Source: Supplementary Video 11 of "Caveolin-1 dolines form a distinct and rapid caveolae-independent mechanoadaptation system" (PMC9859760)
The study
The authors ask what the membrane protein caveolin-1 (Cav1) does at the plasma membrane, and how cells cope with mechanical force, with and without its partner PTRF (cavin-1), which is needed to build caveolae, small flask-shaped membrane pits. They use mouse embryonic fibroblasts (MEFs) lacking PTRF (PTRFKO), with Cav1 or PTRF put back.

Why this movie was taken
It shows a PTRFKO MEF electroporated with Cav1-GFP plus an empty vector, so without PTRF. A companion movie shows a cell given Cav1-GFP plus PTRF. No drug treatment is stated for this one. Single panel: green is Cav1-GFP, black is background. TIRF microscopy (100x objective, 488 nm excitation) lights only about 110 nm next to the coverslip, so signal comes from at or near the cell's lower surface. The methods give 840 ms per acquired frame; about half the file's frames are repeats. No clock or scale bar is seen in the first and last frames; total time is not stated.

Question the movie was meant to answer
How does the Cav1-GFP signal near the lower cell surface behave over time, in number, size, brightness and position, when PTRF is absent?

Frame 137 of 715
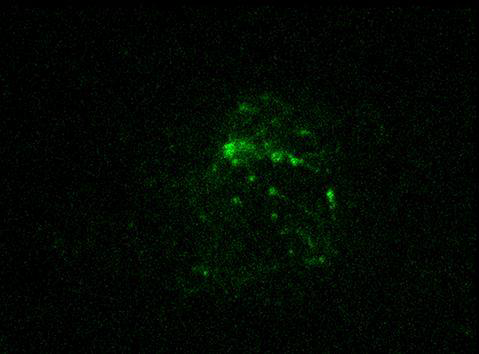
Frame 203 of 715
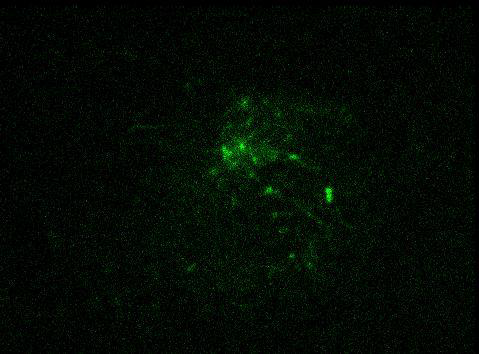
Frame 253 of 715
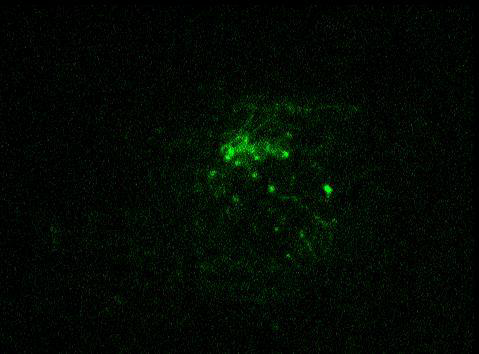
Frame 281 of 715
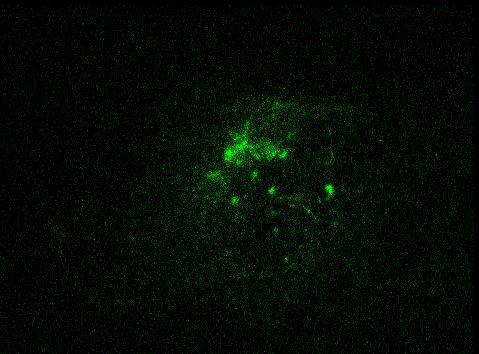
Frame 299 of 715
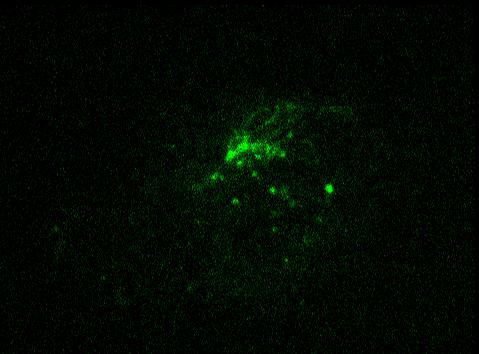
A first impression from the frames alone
The anchored Cav1 bodies slowly converge, so they do not share a simple drift. Seen: judged by eye on the close-ups, the gap between the tailed body and the rod shrinks gradually by about a fifth from frame 137 to 715. Most of this comes after about frame 425. The dense end, tailed body and branched patch move toward the rod, while the rod moves slightly the opposite way. Along the perpendicular direction spacing changes little. My earlier note treated a small shared shift as stage or whole-cell drift, but drift cannot change distances between bodies. Inference: the bodies may sit on a scaffold (cortex, stress fibres or perinuclear cage) that contracts or relaxes along one axis, or the cell may be slowly retracting. That would make them passive strain markers in a cell without caveolae, which suits the mechanical question of the study. The dense end changes shape, so its position is the least certain; the tailed body and rod are the better pair.

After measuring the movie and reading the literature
Some caveolin bodies near nucleus drift closer
In one cell lacking the caveola-building protein PTRF, a few long-lived bright caveolin bodies at the cell's underside move about 15% closer together, in uneven steps, but no general contraction of the cell is seen and the cause is unknown.

First what is missing. This is one cell, without actin, nuclear or organelle label, without beads or inhibitor, and no second untreated PTRF-lacking cell is available. Mechanism cannot be tested here.

The reader saw bright Cav1 bodies approach one another and proposed a scaffold contracting along one axis, or a retracting cell.

The approach of particular bodies is real. The rod and tailed body go from 58.4 px near frame 137 to 47.9 px at the end; from frame 253, when the rod is a compact dot, the loss is 16%. Before that the measurement is unsafe: the rod shortens, the tailed body's centre jumps, and a lower punctum probably changes identity. After 425 the dense end, tailed body, patch and puncta move right by 2.5-7.3 px, while the rod and a faint far-right spot stay within half a pixel in x.

Details differ. The change is stepwise, flat from 253 to 379 and fastest after 635. In the central group perpendicular gaps fall too, by 15-17%.

Drift is excluded as the cause: the file was stabilised by sideways shifts and the jitter is largely shared, but shifts leave distances unchanged. Retraction is not supported, as the diffuse glow spreads.

The contracting-scaffold idea fares poorly once bodies are not hand-picked. Over 261->701, 14 of 16 pairs shorten, though from only 7 spots. Over 425->701, when most of the convergence occurs, 19 of 30 shorten, and 0 of 111 five-body groups shrink by 12% on both axes; by 601->701 it is 49 of 82. The x-strain of the chosen group vanishes when the rod is left out of the fits starting at 430 or 540. Fits ending at 530 give small strains of mixed sign. In favour, shifts decline with position across nine bodies (slope -0.072 ± 0.015, or -0.058 ± 0.021 without the rod). Videos 12-14 show no net convergence, although Video 14 has some strongly shrinking groups.

I favour ordinary repositioning of a few tubule-linked Cav1 compartments (0.6) over local contraction (0.17). Tubules are seen extending and collapsing; everything about cause is inference.

The paper uses this movie for spot brightness in Fig. 7a,b and plots no positions there; numeric source data could not be read. Cav1 vesicles moving with contractile actin arcs are known from U2OS cells (PMC8076160). What remains is one low-interest case, in a cell without PTRF. A useful test would track such bodies in several untreated cells with F-actin and endosome markers, beads, and blebbistatin.

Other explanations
1. Contraction of a local cortex or perinuclear scaffold with passive bodies. For: graded shifts; 14 of 16 pairs (261->701). Against: 0 of 111 quintets at 425->701 and 0 later, when most of the convergence occurs; x-strain vanishes without the rod; no actin or myosin test. Likely 0.17.

2. Whole-cell retraction. Against: diffuse footprint grows, area above 4 grey levels 37,033 (140) to 43,332 px (695); the glow is only a proxy for adhesion. Likely 0.04.

3. Drift, stabilisation or magnification. The file was shifted digitally (straight black borders). After frame 371 fast jitter correlates with a faint far spot, r 0.53-0.85; over longer windows 0.30-0.64; border position versus body position gives r -0.34. Shifts cannot change distances. Rescaling would not leave the rod-to-far-spot gap unchanged (-0.4 versus 0.0 px). Likely 0.03.

4. Brightness redistribution, hand-offs or tilt. Real before about 260 and may contribute later, since only one focal layer is seen; it does not readily explain a like-signed shift of several bodies. Likely 0.16 as main cause.

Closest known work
PMC8076160 (opened by passages): in U2OS cells CAV-1-mEGFP vesicles move with contractile actin arcs in retrograde flow and slide along filaments; perinuclear vesicles show no regular movement. Same: directional shared motion of Cav1 bodies over minutes. Differs: actin labelled, a middle cell layer, not a PTRF-knockout cell. Left as new here: one PTRF-lacking cell in TIRF with a few central bodies approaching, cause unknown.

PMC7877910 (opened by passages): myosin II pulses reorganise ventral cortex, mostly beneath the nucleus; a possible engine, no Cav1 tracked in the passages read.

PMC9859760 (source, opened): same movie, intensity only.

PMC3091875 (abstract opening only): fission of tubular endosomes leads to movement; a lead, not a test.

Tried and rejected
- Drift or stabilisation as the cause of changed distances.
- Whole-cell retraction: footprint grows.
- Single-axis strain for the chosen core: perpendicular spacings fall too; but the full late field shows no clear perpendicular strain.
- My earlier claim that matched control groups rule out chance: withdrawn. It compared a chosen group with random ones. Repeated without choosing, the main movie gives 2 of 28 quartets and 1 of 20 quintets (261->701), and none later. Over 261->701 none of the control groups did so, which remains mild support.
- By the spot tracker, 0 of 8 pairs 45-80 px apart shorten by >=14% over 261->701; rod-tailed body lies just below that cut (57.2 to 49.5 px, -13.5%).
- Not possible: actin, blebbistatin, nuclear or endosome marker, beads, a second untreated PTRF-lacking cell.

